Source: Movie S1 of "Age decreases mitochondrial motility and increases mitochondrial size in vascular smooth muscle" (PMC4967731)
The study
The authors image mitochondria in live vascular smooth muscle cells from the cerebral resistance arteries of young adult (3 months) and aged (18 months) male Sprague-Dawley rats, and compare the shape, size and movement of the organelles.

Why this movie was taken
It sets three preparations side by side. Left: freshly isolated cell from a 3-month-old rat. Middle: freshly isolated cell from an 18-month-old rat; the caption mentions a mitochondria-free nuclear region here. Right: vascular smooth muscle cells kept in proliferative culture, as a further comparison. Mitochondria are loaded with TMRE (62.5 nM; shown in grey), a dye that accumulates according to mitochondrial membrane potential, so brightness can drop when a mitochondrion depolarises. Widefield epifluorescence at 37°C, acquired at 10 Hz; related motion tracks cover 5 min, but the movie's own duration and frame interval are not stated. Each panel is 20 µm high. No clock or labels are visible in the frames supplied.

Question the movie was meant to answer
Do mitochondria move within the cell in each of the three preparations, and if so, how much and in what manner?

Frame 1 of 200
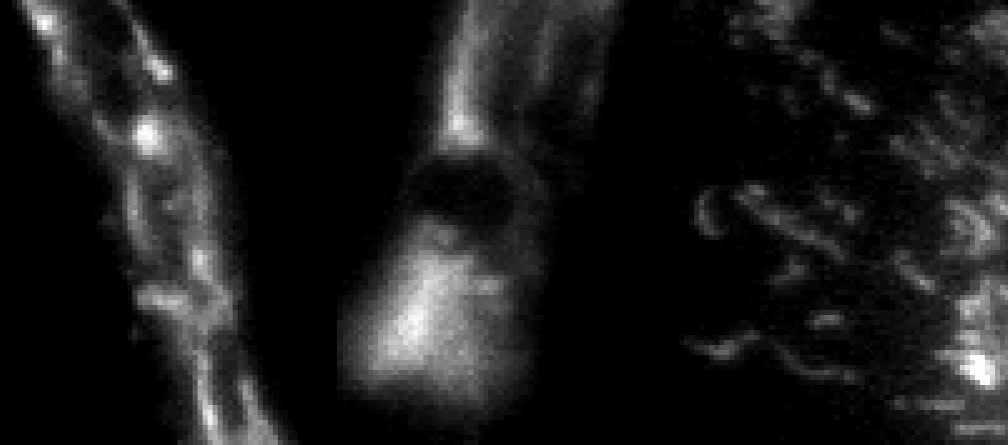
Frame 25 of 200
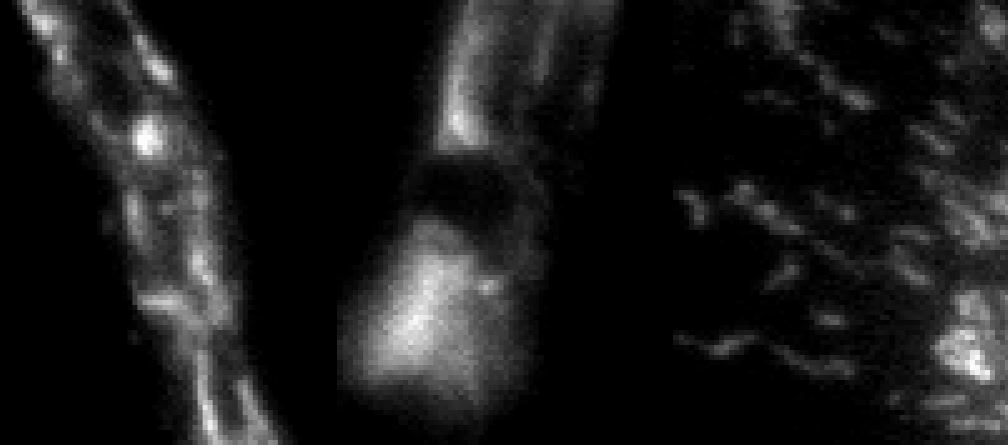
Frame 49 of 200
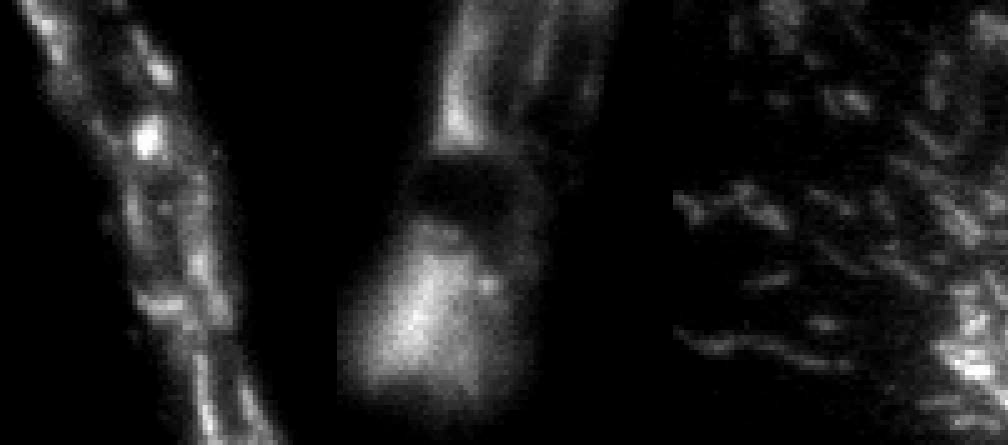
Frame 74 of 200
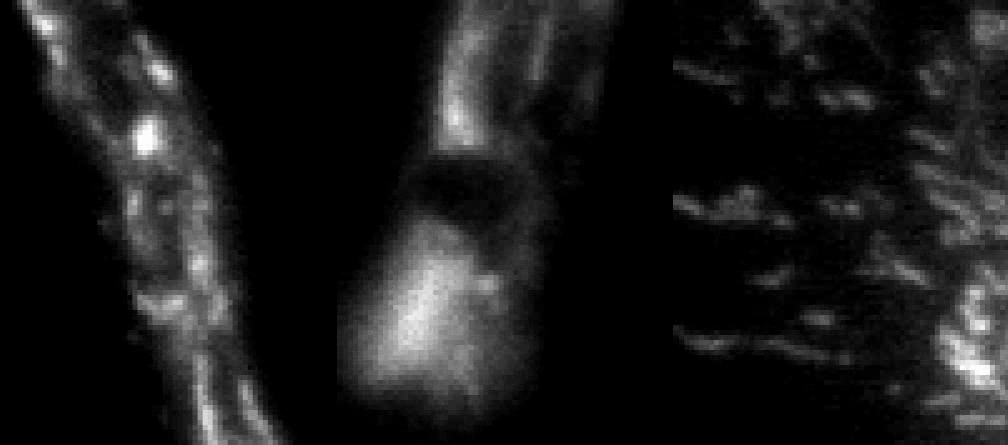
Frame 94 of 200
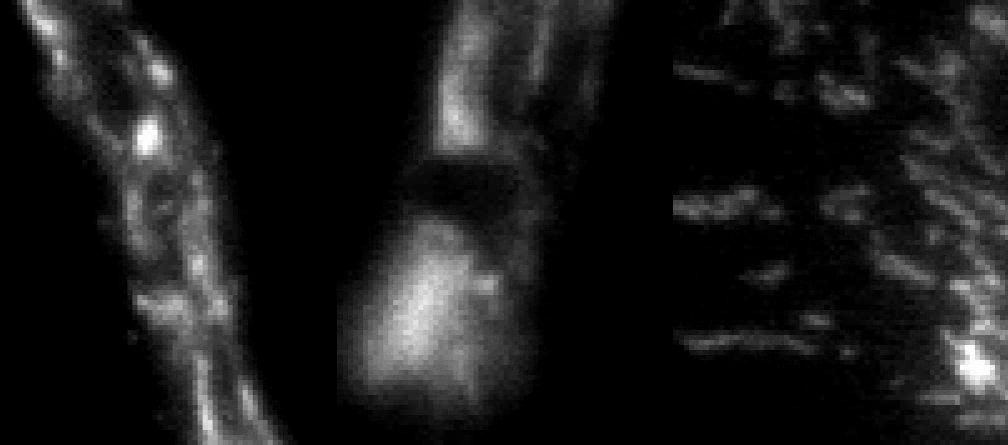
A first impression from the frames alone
Mitochondria near one cell margin shift the same way together, as if the cytoplasm or cell edge were retracting. Seen: the inner part of the outer thread and the bead shift by roughly 1.5-2 µm toward the short near-stationary rod. The small spot below them and the short rod under the cluster shift the same way by about 1 µm. Mitochondria higher up move only a few tenths of a micrometre in that direction. The area lacking even faint haze in that corner appears to grow. The earlier notes treat these as independent sideways sweeps. Inference: a displacement shared in direction and fading away from the margin fits edge retraction or cortical flow, with organelles carried passively. Some 'mobility' in culture would then be cell deformation rather than motor transport. Imperfect evidence: no membrane marker, and the haze is faint.

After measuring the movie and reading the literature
Mitochondria drift together near one cell margin
In one cultured artery muscle cell, three mitochondria near the lower side of the mitochondrial network drift slowly inward at the same rate, which could mean that the cell's margin or internal scaffold carries them, but no image of the moving edge exists to prove it.

The claim that the cell edge retracts cannot be tested here: there is no moving image of the edge, no drug treatment and no second cell. What can be checked is the shared drift of mitochondria, and that holds in part.

In the one cultured smooth muscle cell, I followed five objects in the lower part of the network: a long thread, a bead at its inner end, a spot, a rod under the bright cluster and another rod at the bottom. All five move up, into the cell. The bead shifts 1.76 µm and the thread's inner end 1.66 µm; the spot moves about 1.2 µm before it is lost near frame 140. These three of five share one steady rate, 9-10 nm per frame. The two rods move at 3.5-3.6, no faster than the fastest upper object (4.8), and 8 of 10 upper tracks also go up, two go down. So the claim narrows to three organelles, and a smooth fading away from the margin is not shown.

Stage drift is too small (0.22 µm), and the gap between bead and short rod shrinks from 2.35 to 0.99 µm.

The first reader's supporting sign, the growing dark corner, is real but weak: blurred light from the organelles predicts a 50% fall and 61% is observed. The brightfield arc in Fig 4Da is only a hint. Organelles lie outside it at both times in my hand registration, less so at the end.

The thread moves broadside, unlike usual motor transport along microtubules (established knowledge). It both straightens, its bow falling from 0.36 to 0.04 µm, and rises 0.74 µm on average. An inward pull of margin or cortex (about 50%) and the sweep of a cytoskeletal bundle inside a fixed edge (about 38%) therefore remain close rivals. Short-term velocities are uncorrelated, which favours neither and is a weak test.

The paper's track map, Fig 4Dc, already draws these movements as mitochondrial tracks without remarking on their common direction. Its Methods exclude whole-cell movement by eye; I found no correction for local deformation. Sideways mitochondrial motion coupled to microtubules is published (PMC10008531). What remains new is a sustained one-way drift of three mitochondria at one margin of one cell, of modest interest and with no bearing on the young-versus-aged result.

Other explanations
1. Sideways sweep and straightening of one cytoskeletal bundle holding thread, bead and perhaps spot, with a fixed edge: about 38%. For: the thread's bow falls from 0.36 to 0.04 µm rms and its slope changes from +0.064 to -0.045, so straightening and tilt account for part of the inner end's larger shift; mitochondria and microtubules are known to move sideways together (PMC10008531). Against: the thread's mean also rises 0.74 µm and the spot lies off the thread yet keeps its rate. Not separable from the best guess without a marker.
2. Independent motor-driven movements sharing a direction by chance: about 10%. For: uncorrelated steps, slower rods, 8 of 10 upper objects also go up. Against: three matching steady rates, broadside motion.
3. Stage drift, focus or bleaching: about 2%. Upper drift only -0.22 µm; gaps change; panel mean constant. Focus may explain loss of the spot.

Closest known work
Nearest opened: PMC10008531 (passages), Xenopus melanocytes: mitochondria and neighbouring microtubules move sideways together, and microtubule jitter is proposed to be passed to mitochondria. Same: passive sideways motion. Differs, and all that is left as new: a sustained one-way drift of 3 organelles near one margin, in a smooth muscle cell.
PMC3884171 (opened, passages): review of vascular smooth muscle mitochondria; Brownian, stochastic directed and long-range motor motion in cultured cells; carriage by cell-shape change not mentioned in passages read.
PMC4967731 (source, opened): plots the tracks.
Abstract or opening only: PMC6125338 (myosin II affects vesicle mobility in fibroblasts), PMC5688094 (advection in fly oocytes), PMC4766498 (fibroblast edge retraction), PMC5705165 (centripetal flow model). None is about mitochondria at a retracting edge.

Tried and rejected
Haze as an edge marker: it recedes, but a blur model fitted on the early frames predicts most of the decline from organelle light alone (50% predicted, 61% observed); withdrawn as evidence. Dense optical flow: uniform-shift control -1.92 for -1.8 µm, but real tracks jumped between organelles, so not used. Spot tracker for the bead was captured by the thread; replaced by ridge tracking. Velocity-step correlation: none found, and no power shown for a nearly linear drift. A smooth displacement gradient from the margin: not supported, because the two rods move no faster than one upper object. Whole-panel drift rejected.

